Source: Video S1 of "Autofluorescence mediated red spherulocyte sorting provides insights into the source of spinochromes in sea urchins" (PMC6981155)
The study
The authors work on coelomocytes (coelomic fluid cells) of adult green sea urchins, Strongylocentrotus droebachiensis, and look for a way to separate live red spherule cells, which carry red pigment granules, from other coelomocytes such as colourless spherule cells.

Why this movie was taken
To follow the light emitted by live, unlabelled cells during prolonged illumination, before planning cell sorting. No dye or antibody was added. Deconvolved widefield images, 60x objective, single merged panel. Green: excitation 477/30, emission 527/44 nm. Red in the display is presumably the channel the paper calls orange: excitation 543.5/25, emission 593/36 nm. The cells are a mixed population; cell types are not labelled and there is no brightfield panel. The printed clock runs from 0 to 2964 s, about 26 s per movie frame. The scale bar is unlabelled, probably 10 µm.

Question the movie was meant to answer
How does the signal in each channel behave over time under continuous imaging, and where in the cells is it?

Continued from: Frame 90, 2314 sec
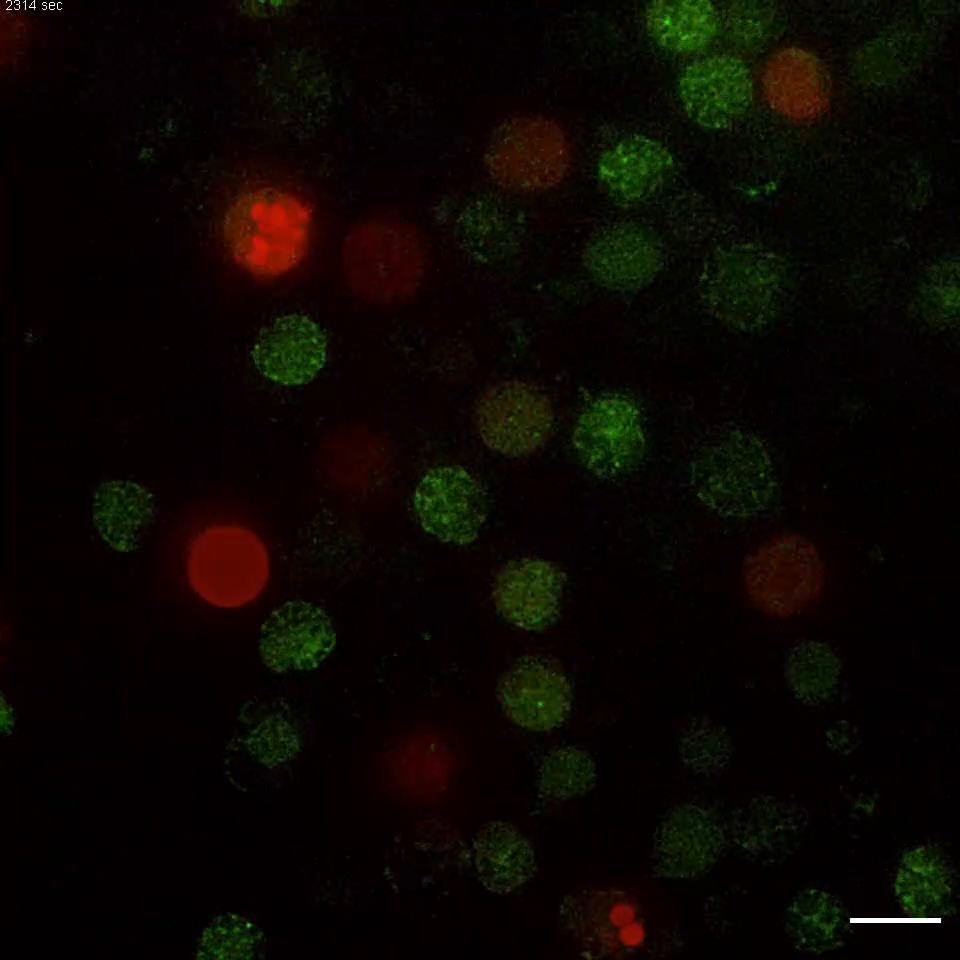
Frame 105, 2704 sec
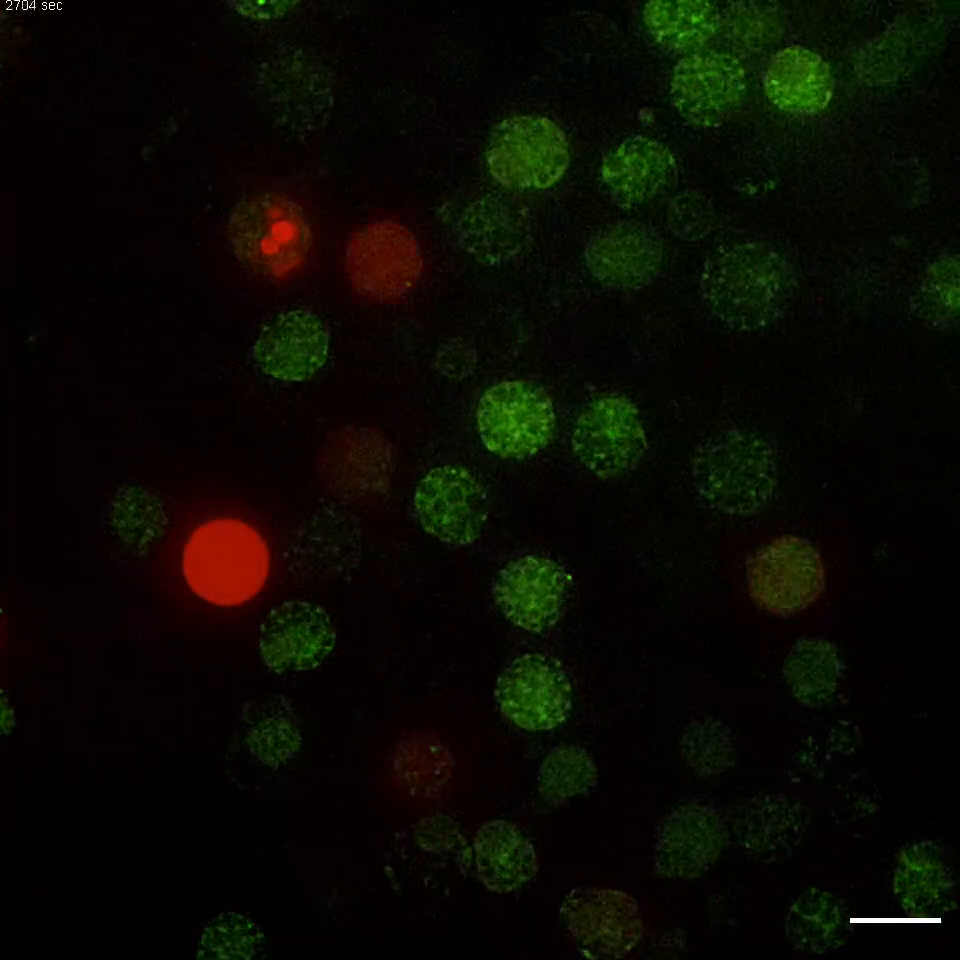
Spherules left in the remnants are still opening one by one, and each probably refills the residual cell body before its pigment or photoproduct escapes. The lower cell shows this most directly: at about 2444 s one of its two spherules is being lost as 593 nm emission floods the surrounding remnant, which clears by 2496 s; the other is gone by 2652 s. This favours late-opening spherules over a hidden second cell for the pulses elsewhere. The mid-left remnant pulses near 2392 and 2652 s, the lower-central one at 2444 s, and each drops within about 50 s. The upper-left cluster thins to a few bodies.

Several emptied remnants meanwhile shift gradually from 593 to 527 nm. Their 527 nm signal forms a mesh around dark rounded gaps, so the product is probably bound to residual cytoplasm or membrane between spherule spaces.

The smooth left-hand cell keeps brightening, perhaps swelling slightly, without rupture.

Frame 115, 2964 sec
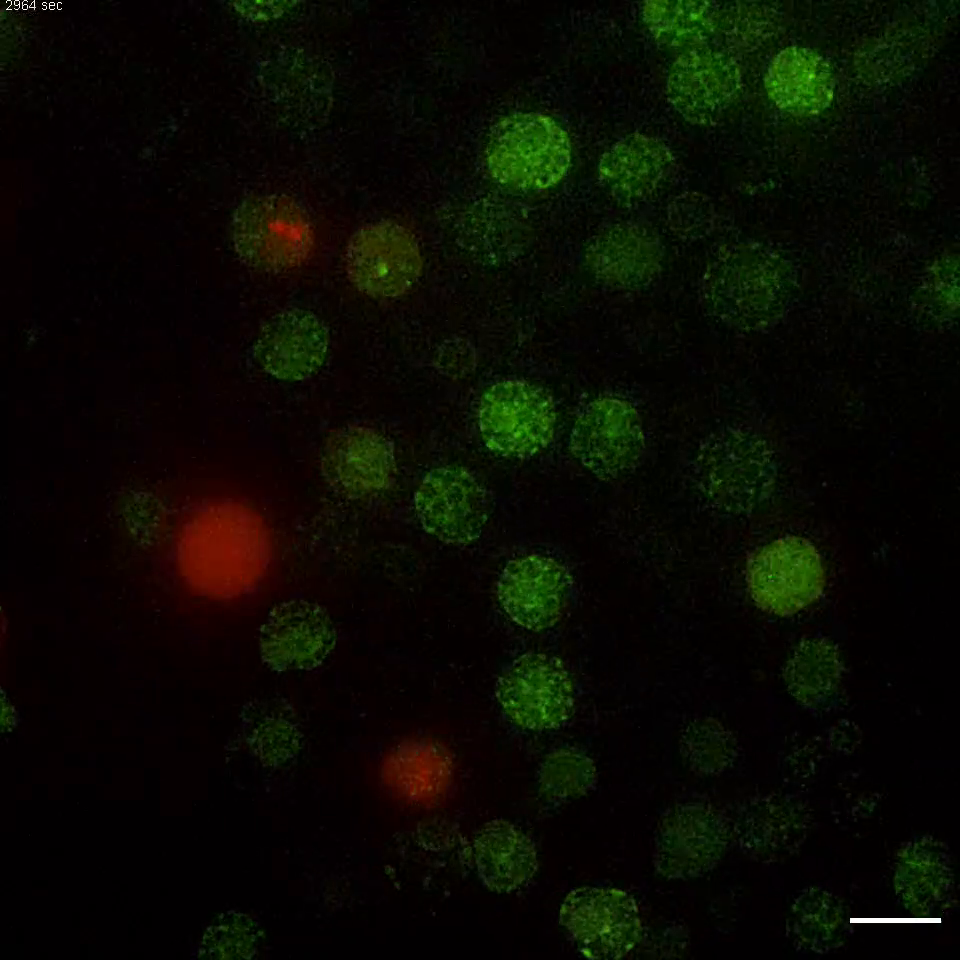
The smooth left-hand cell finally loses containment, so its long stability was delay, not resistance. It brightens until 2938 s and widens from about 9.5 to over 10 µm, probably through osmotic swelling, then its 593 nm signal falls by more than half by 2964 s, its edge blurs and haze spreads around it.

Residual spherules keep opening. In the upper-left remnant, all but one large body are gone by 2756 s; 593 nm emission then floods the cell body as that one is lost, leaving a thin strip. The lower-central remnant peaks at 2886 s, empties by 2912 s and refills. Its smooth-looking neighbour near the cluster loses 593 nm signal by 2730 s, exposing a persistent 527 nm spot, and flashes once more at 2808 s, while several remnants shift toward 527 nm as bound photoproduct probably accumulates.

Overall, 593 nm emission moves from spherules to cytoplasm to medium, whereas late 527 nm emission marks residues. Early, low-dose signals would therefore serve sorting best. Without an unilluminated control, light remains the probable trigger. Red spherule cells in the study's other recordings pass through the same sequence, so these are probably red spherule cells too, though this movie alone cannot prove it.

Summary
Sea urchin coelomocytes carry their own emitters. Some cells emit at 527 nm from puncta and a haze; the haze loses two-thirds of its signal within 26 s and the puncta fade more slowly, probably by photobleaching. Others emit weakly at 593 nm, and many prove to be packed with spherules, the granules that store secretory material. Under illumination about ten of these gain 40–65% at 593 nm in the first 26 s and several saturate the display by 130 s, probably through photoconversion or dequenching of granule contents. Emitter then spreads into the cytoplasm, seen as a network around rounded bodies (313 s), sometimes collects in a blister, and leaves the cell as haze when containment fails. Seven of the ten fail between about 200 and 730 s. Initially quiet cells mostly follow by about 1800 s, and the left-hand cell only near 2964 s. Some spherules outlast their cell and appear to open singly, refilling the remnant in brief pulses. The emptied bodies gain mottled 527 nm emission, which dominates by the end. Photodamage to spherule and plasma membranes is the likely cause, but no unilluminated control shows this.

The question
The movie answers this clearly for direction and location, but only partly for kinetics and cell identity. The 527 nm signal starts in puncta and diffuse haze, fades early (mostly 0 to 130 s), surges transiently around failing cells (364, 962 and 1144 s), then rises slowly in mottled remnants (1534 and 2964 s). The 593 nm signal starts in spherule-packed cells, climbs, moves to cytoplasm (313 and 962 s) and medium, and is mostly lost by 2964 s. Neither channel is therefore stable, and only the earliest frames suit sorting. Saturation prevents full quantification. The haze at 364 s is not a display rescaling, because existing puncta gain no contrast. Red spherule cells are the likely class: in the study's other recordings they show the same network, haze burst and surviving spherules, and in brightfield they start almost opaque and clear as they empty. The dim 593 nm cells here look dark against 527 nm haze, as opaque cells would. Colourless spherule cells cannot be excluded without brightfield of this field.

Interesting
1. Neighbouring cells fail up to about 45 min apart. Initial brightness does not set the delay, since the upper-left lobed cell is the brightest at the start yet lasts until about 1800 s; the gain in the first 26 s predicts it better, because no cell lacking that gain fails before 780 s. Granule absorption, antioxidant capacity or maturity might decide it. The spread is certain, its cause is not. Test by varying light dose, adding oxygen scavengers, and measuring absorbance per cell.

2. Some spherules survive loss of cytoplasm and then disappear singly, with the 593 nm signal refilling the residual body (about 2444 and 2756 s); such pulses in emptied bodies begin by 832 s. Spherule membranes may resist independently, and a residual gel may trap pigment. I am fairly confident, since a red spherule cell recorded alone also keeps spherules after its haze burst and loses them one by one. Test with membrane-impermeant dyes and faster 3D imaging.

3. Emptied bodies gain 527 nm emission over minutes, and a loose body shifts from 593 to 527 nm without a visible cell. Photoproduct may bind protein or membrane, as a naphthoquinone could; red spherule cells are known to store and release echinochrome A (PMC9471872). The gain is clear, the chemistry is a guess. Test with emission spectra, purified echinochrome irradiated with protein, pH clamping, and pauses in darkness.

